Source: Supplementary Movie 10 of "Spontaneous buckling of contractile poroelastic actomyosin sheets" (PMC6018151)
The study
The authors mix purified actin (rabbit skeletal muscle), the cross-linker fascin and clusters of skeletal muscle myosin II with ATP, and place a drop in a thin, sealed chamber whose surfaces are coated to stop proteins sticking. There are no cells. The drop only partly fills the chamber, so it does not touch the side walls. They study how a thin sheet that starts out homogeneous behaves under its own motor activity.

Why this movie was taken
It follows one whole sheet from above by low-magnification fluorescence imaging, to compare its behaviour with that of other sheets made under the same conditions. Only actin (Alexa-Fluor 488) is labelled in the movie, shown in grey; brighter means more actin. Single panel. The printed clock, read as minutes:seconds, runs from 00:06.914 to 32:11.223 over 25 frames; whether the frames are evenly spaced is not stated. Scale bar 501 µm. The chamber height and drop volume for this sheet are not given in the text available.

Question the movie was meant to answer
How do the shape, size, integrity and actin distribution of the sheet change over time, if at all?

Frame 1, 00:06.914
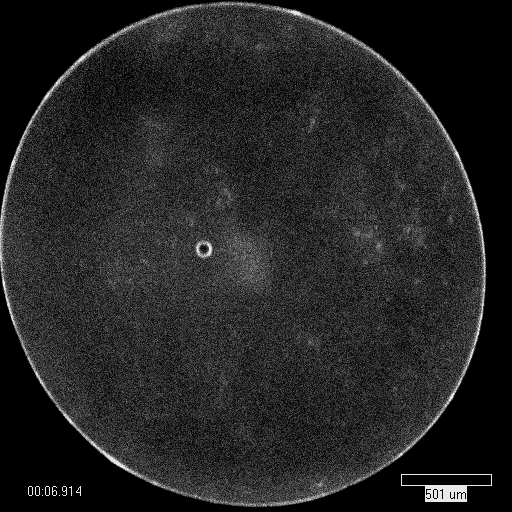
This is a minimal contractile material with no cells. Actin filaments bear the load, fascin bundles and links them into a network, and myosin II clusters burn ATP to slide filaments past one another. In cross-linked actin networks generally, filaments resist tension better than compression, so this sliding adds up to net contraction once the links span the gel. The passivated surfaces leave the sheet unanchored, so it can pull against little except its own elasticity and the fluid it must squeeze out or drag through. The experiment asks whether that internal stress shrinks the sheet evenly, concentrates actin, bends it or tears it.

About seven seconds into the clock, the network still fills a nearly round disc roughly 2.7 mm across, so no large-scale contraction is evident. Actin is finely spread but not even: denser patches lie near the centre and on one flank, while a sector near the margin shows less than half the brightness of the core, and a patch beside the centre is slightly dim. Such thin places could be weak spots once tension builds. Actin is also enriched in a thin, continuous rim at the free boundary, and a ring about 90 µm wide surrounds a dark, actin-poor core near the middle, probably a small bubble or a hole. Both rims may reflect actin gathering at an interface or early contraction from a free edge; one frame cannot separate these. Myosin and fascin are unlabelled, so motor activity must be inferred from actin movement.

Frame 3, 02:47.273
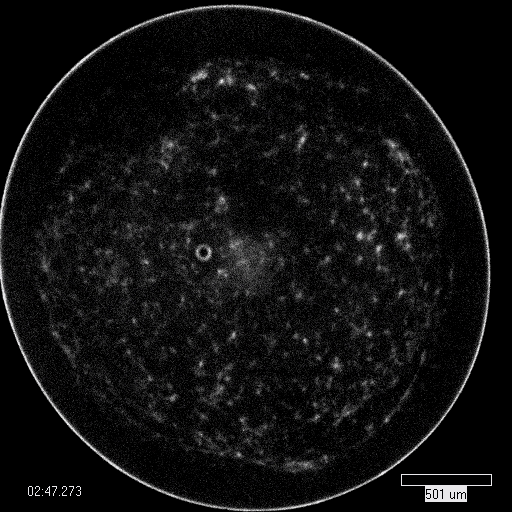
The actin network is now contracting, and it has pulled away from the drop boundary. The outer rim keeps its size, so it probably marks the drop's fluid interface with some adsorbed actin; my earlier suggestion that it could show contraction from a free edge looks wrong.

By 01:27 actin had gathered into small clumps while the network still came close to the rim. By 02:47 an actin-poor gap of roughly 200–300 µm surrounds the gel. Outlying clumps moved inward by about 130 µm in the last 80 s (roughly 1.6 µm/s), whereas many clumps nearer the centre barely shifted, as expected when shortening adds up across linked material.

The gel's margin is broken on one flank, leaving a concave gap over half a millimetre wide between two clump-rich lobes. This is the sector that was already actin-poor, so the network may have failed there under tension or may never have been well connected; the lobes are moving closer, not apart. The patch beside the centre has also thinned to well under half of the core signal. Both are candidate ruptures. Myosin is probably drawing actin into clumps at the expense of the links between them; in another actomyosin system, clustering starves the network of connections and motors rupture it (PMC5067607). The small central ring has not widened, arguing against a tear opening there.

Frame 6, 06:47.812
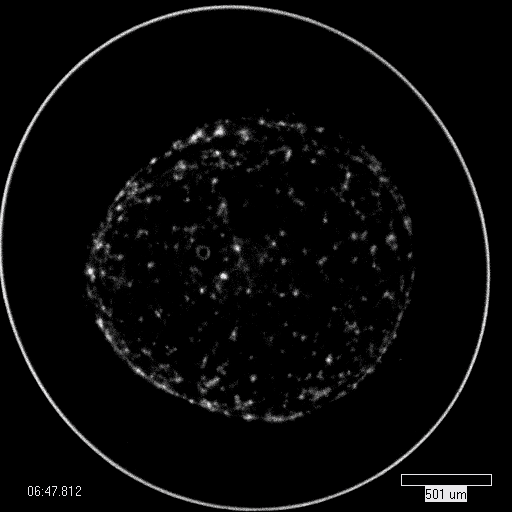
The gel keeps contracting, most strongly at its periphery. Its mean diameter falls from about 2.2 to 1.75 mm in 4 min, and edge retreat slows to about 0.8 µm/s. Edge clumps moved inward by some 300 µm or more in places while clumps near the centre barely moved, so the outer gel was compressed radially far more than the core. That packing, along with local condensation, probably builds the band of dense actin now lining most of the edge.

The broken flank has been drawn closed: by 04:07 a chain of clumps bridged the two lobes, and it now runs as an outer row in front of a second row, with an actin-poor strip between them that narrows. A gap at a contracting margin can close this way as the perimeter shortens, so it does not spread into the sheet. Inside, the network looks increasingly like separate clumps with dark spaces between them, widest in the patch beside the centre. Links may have broken there, although a dim network could fall below the display's black level. Distances across the core shorten slightly, so no hole is visibly pulling open.

A plausible reason for the edge-first pattern is drainage: myosin stress acts throughout, but fluid escapes most easily at the free edge, so the network there collapses first, and the denser gel then resists. Myosin exhaustion could also slow it.

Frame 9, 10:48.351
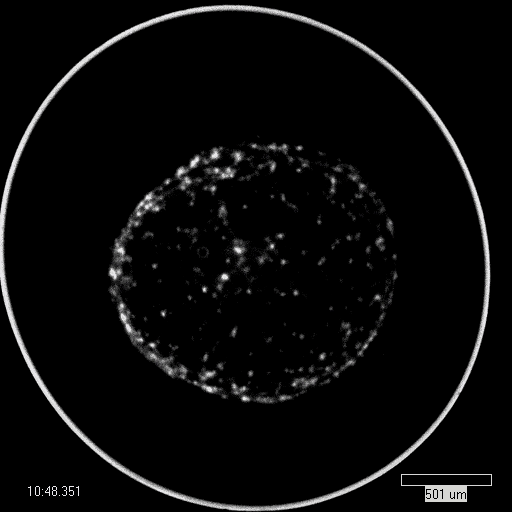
The gel keeps contracting with no new tear visible, but more slowly, and shortening remains concentrated in a peripheral zone. Its mean diameter falls from about 1.75 to 1.5 mm in 4 min, so edge retreat averages roughly 0.5 µm/s. On one flank, an edge clump moved inward by about 135 µm and a clump behind it by only 25 µm, shortening the material between them by about a third. From there to the centre, spacing changed only a few per cent.

This sharp difference supports edge-first collapse, probably with drainage limiting how far compression reaches; uniform motor exhaustion alone would not create it. The edge actin band becomes denser and more continuous, although out-of-plane bending could also brighten it when viewed from above.

The small ring stays fixed and fades while neighbouring clumps shift slightly, favouring a bubble or surface feature over a hole in the gel. The outer rim brightens and thickens without shrinking, perhaps as unincorporated actin collects at the fluid interface.

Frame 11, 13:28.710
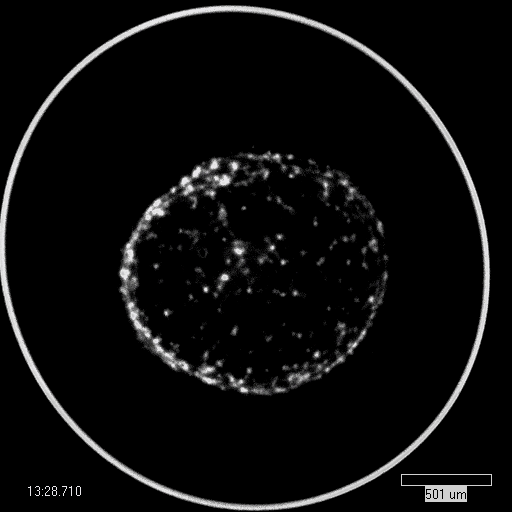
The gel is still contracting as one piece, but more slowly, and almost all the shortening is still in a narrow peripheral zone. Its mean diameter falls from about 1.5 to 1.4 mm, so the edge retreats by roughly 0.3 µm/s. On one flank, a bright edge clump moves inward by about 60 µm, and it slows within this interval. A clump roughly 200 µm behind it moves only about 10 µm, so the material between them shortens by nearly a quarter, whereas the stretch from there to the centre changes by about 1%.

The core therefore remains nearly uncompressed in the plane. This fits drainage-limited collapse, although a stiffening edge or dwindling ATP could add to the slowing. Actin in the edge band packs into a nearly continuous line on that flank. Softer haze beside parts of this line, and doubled arcs elsewhere, could mean that the edge is tilting or folding out of plane, but a top view cannot confirm it. No tear appears.

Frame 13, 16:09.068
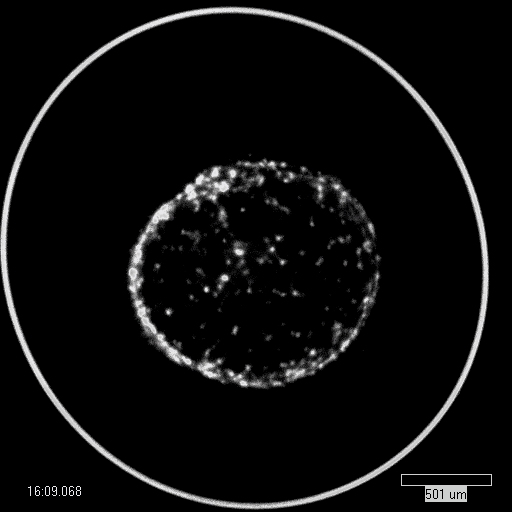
The gel keeps contracting slowly, and the compaction zone now seems to work inward from the edge. Its mean diameter falls from about 1.4 to 1.33 mm, so the edge retreats at roughly 0.25–0.3 µm/s.

In the clump-rich part of the band, two rows of actin clumps move inward together by nearly 40 µm and keep their spacing within a few per cent, while the stretch between the inner row and the next clump inward shortens by about a fifth. Compacted actin therefore probably resists further radial squeezing and advances as a stiff rim, leaving looser gel just inside to collapse. This adds weight to edge stiffening alongside drainage, although waning motor activity could still contribute.

The core again changes by only about 1%. As the perimeter shortens by some 6%, edge clumps crowd into a more continuous line. No tear appears, and folding remains unproven. The small ring is no longer visible.

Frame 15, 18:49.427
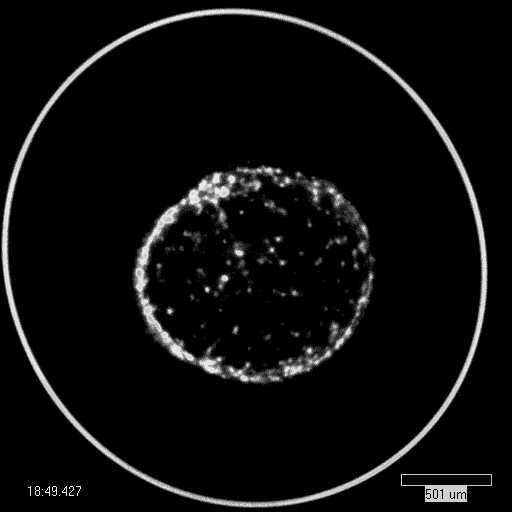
The gel is still contracting slowly in one piece, and its stiff, compacted rim keeps closing on a core that hardly shortens. Its mean diameter falls from about 1.33 to 1.27 mm, so the edge retreats at roughly 0.2 µm/s, with no sudden change within the interval. On one flank, an edge clump moves inward by nearly 40 µm while a clump about 140 µm behind it moves only about 10 µm, shortening the gel between them by about a fifth. From there to the centre, spacing changes by 1–2%.

The two rows in the clump-rich band again travel together, supporting an advancing dense rim. Gradual slowing fits rising drainage and compaction resistance, but falling ATP would look similar. The gel keeps its slightly oval outline as its perimeter shortens by 4–5%, packing edge actin without tearing. Haze outside part of the edge line persists, so tilting or folding remains possible. The drop boundary draws in by under 1%, perhaps through slight fluid loss.

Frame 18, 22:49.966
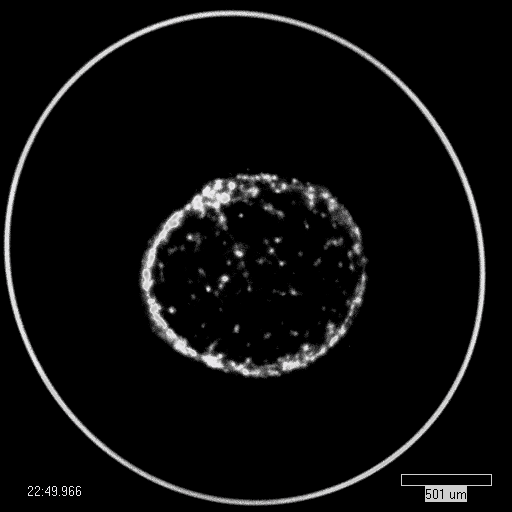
The gel is still contracting as one connected piece, at a slower pace again: its mean diameter falls by about 5%, to roughly 1.2 mm, so the edge retreats at about 0.15 µm/s. On one flank, a dense edge clump moves inward by nearly 40 µm while a clump some 105 µm behind it moves only about 10 µm, so the gel between them shortens by about a quarter. The two rows in the clump-rich band still advance together.

Compression is not spreading to the centre. Spacings among the central clumps shrink by only about 1–3% over these 4 min, no faster per minute than before; the few per cent lost farther out belongs to the gel just inside the margin. Averaged around the edge, the outermost strip now shortens less than gel somewhat deeper, as expected if packed actin stiffens and hands the collapse to the looser material behind it.

A shallow notch remains where the clump-rich band meets its smoother neighbour, only about 10 µm deep and no deeper than before, so it gives no sign of growing buckling. Haze outside the edge line persists, so a tilted or folded edge remains possible. No tear appears. The drop boundary shrinks by about 1%, again suggesting slight fluid loss.

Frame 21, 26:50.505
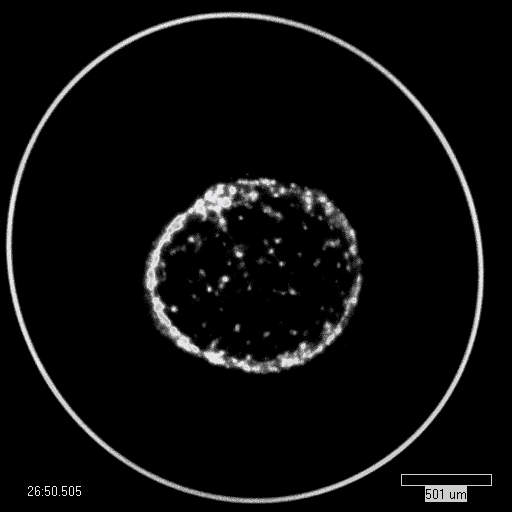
The gel is still contracting as one connected piece, but its final approach is slow. Mean diameter falls by about 4%, to about 1.15 mm, so the edge retreats at roughly 0.1 µm/s with no jump within the interval.

The shortening is less confined to the very edge, mainly because the edge itself has slowed. On one flank, an edge clump moves inward by about 22 µm and the clump behind it by 13 µm, so that stretch shortens by about 10%, well below the quarter lost before. Averaged around the gel, the fastest shortening now lies some 150–250 µm in from the margin. Central clumps draw together by only about 1–2.5% in 4 min, the same slow pace as before, so there is no wave of compression arriving at the core. This fits a packed margin that has become hard to squeeze and a looser zone behind it that is still giving way, with drainage and falling ATP both able to contribute to the slowing.

Actin clumps keep their identity and arrangement rather than merging. The notch persists without clearly deepening, so progressive buckling gains no support, and no tear opens. The drop again shrinks by about 1%, probably through fluid loss.

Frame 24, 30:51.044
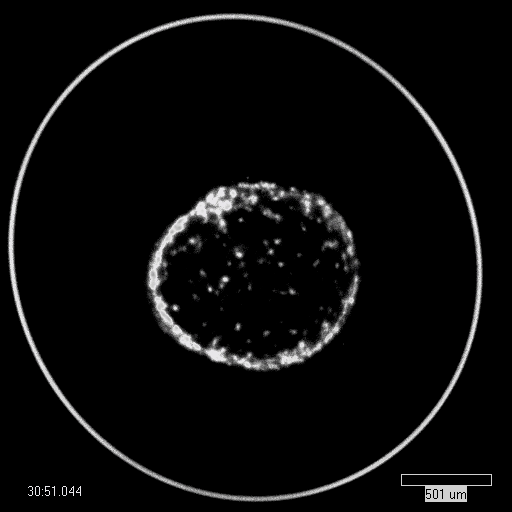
The gel is still contracting as one connected piece but is approaching a standstill. Mean diameter falls by about 3%, to about 1.1 mm, so the edge retreats at roughly 0.07 µm/s, with no abrupt step. The sheet now covers about a sixth of its starting area.

On one flank, an edge clump moves inward by about 13 µm and a clump behind it by about 6 µm. The outermost strip now hardly shortens, most of the remaining shortening lies in the zone just inside the packed margin, and the core's already slow shortening is fading as well. The whole sheet is therefore winding down, probably as the compacted network's resistance comes close to balancing myosin stress; ATP depletion could look much the same.

Sparse core clumps keep their relative arrangement and still draw together slightly. A faint network, too dim to display, may still link them, but clumps this large would also stay put in still fluid if many links had broken. Actin remains concentrated at the margin. The notch and edge haze persist, no tear opens, and the drop shrinks by under 1%.

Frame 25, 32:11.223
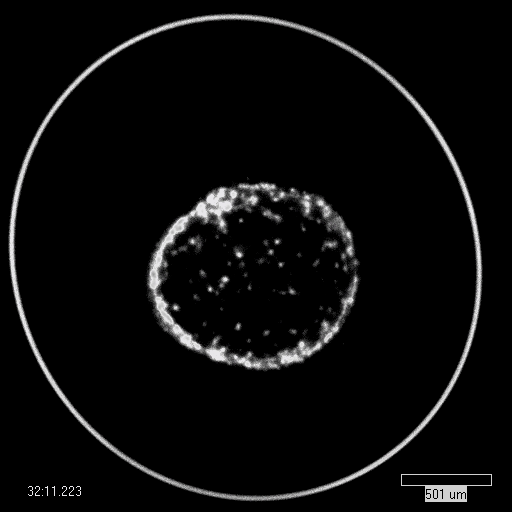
The actin gel has almost stopped contracting. Over the last 80 s its mean diameter falls by under 1%, with most of its edge moving inward by only a few micrometres, and the core clumps and the marginal actin band hold their places. This continues the gradual slowing, but is close to measurement error, so it cannot distinguish elastic and drainage resistance nearly balancing myosin stress from ATP running out.

Across the movie, a disc with finely spread, uneven actin becomes a slightly oval sheet less than half as wide, with a closed, actin-rich margin around a core of isolated clumps. Edge-first drainage remains the likeliest cause of the margin. The core is where integrity is most doubtful: actin withdrawn into clumps leaves little to link them. The authors list this sheet as one that ruptures. I see no late hole opening, so if it broke, the early gap on one flank or local breakage between clumps are the best candidates.

My earlier strain estimates need one caution: they assumed a flat sheet. A margin that shortens more than the core can relieve the mismatch by bending out of plane, and a tilted margin would look both shorter and brighter from above. The persistent edge haze would fit this, but only a side view could test it.

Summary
Myosin II clusters burn ATP to slide fascin-linked actin filaments, pulling together a network that nothing anchors. At 00:07 actin was finely spread across a disc about 2.7 mm wide, but one marginal sector held much less than the core. By 01:27 actin had condensed into small clumps. By 02:47 the gel had detached from the drop boundary, with its margin broken at the thin sector; the shortening perimeter closed this gap over the next few minutes. Mean diameter fell to about 1.75 mm at 06:48, 1.5 mm at 10:48, 1.34 mm at 16:09 and 1.1 mm at 32:11. Retreat of the outermost gel slowed from about 1.5 µm/s to nearly zero.

Shortening was concentrated near the margin, where actin packed into a dense band. Its peak later moved somewhat inward as that band stiffened, but the core shortened slowly throughout and never sped up. Drainage probably explains this pattern: stress acts throughout, but fluid escapes most easily at the free edge. The authors report beads moving outward through another contracting sheet, which supports fluid expulsion. Drainage resistance, network stiffening or falling ATP could each explain the slowing.

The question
The movie answers this clearly for size and outline, but only partly for integrity. The sheet shrinks to about a sixth of its starting area. It goes from nearly round to slightly oval (about 1.1:1) with a shallow, stable notch. Actin goes from finely spread to clumped, then concentrates in a band along the edge while the core looks sparse. The authors list this sheet as one that ruptures. The candidates I can see are the marginal gap at 02:47, in a sector already actin-poor at the start, and local loss of links as the core breaks up into separate clumps. No hole visibly widens after 06:48. Frames 00:07, 02:47, 06:48, 10:48 and 32:11 show this sequence. The movie cannot establish three-dimensional shape, and changing display scaling, with dim actin clipped to black, limits comparison of actin amounts and hides weak links.

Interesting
1. The core shortens much less than the margin. From 10:48 to 32:11, spacings between central clumps fall by roughly 10%, while gel diameter falls by about 26%. This mismatch could bend the sheet or strain weak links. I am confident of the in-plane difference, but bending is a guess. Confocal side views, with tracer beads to follow fluid, would test bending and drainage; varying sheet thickness and diameter would add a check.

2. Actin clumps form early, then keep their identity and arrangement. In the authors' buckling sheet, the core instead ends as continuous dense actin, with a similar dense edge forming first. Clumping here may cost the core its connections, as in another actomyosin system where clusters grow at the expense of links and motors rupture the network (PMC5067607). I am fairly sure of the contrast, unsure of the cause. Laser cuts between core clumps would show whether tension still crosses the gaps; labelling myosin and fascin would show what the clumps contain.

3. Actin persists at the drop boundary after the gel leaves. This rim is probably an adsorbed film, mechanically separate from the gel; the same rim stays behind in the authors' other sheets. Confidence is moderate. Myosin-free drops, a different interface or laser cutting of the rim would test this.

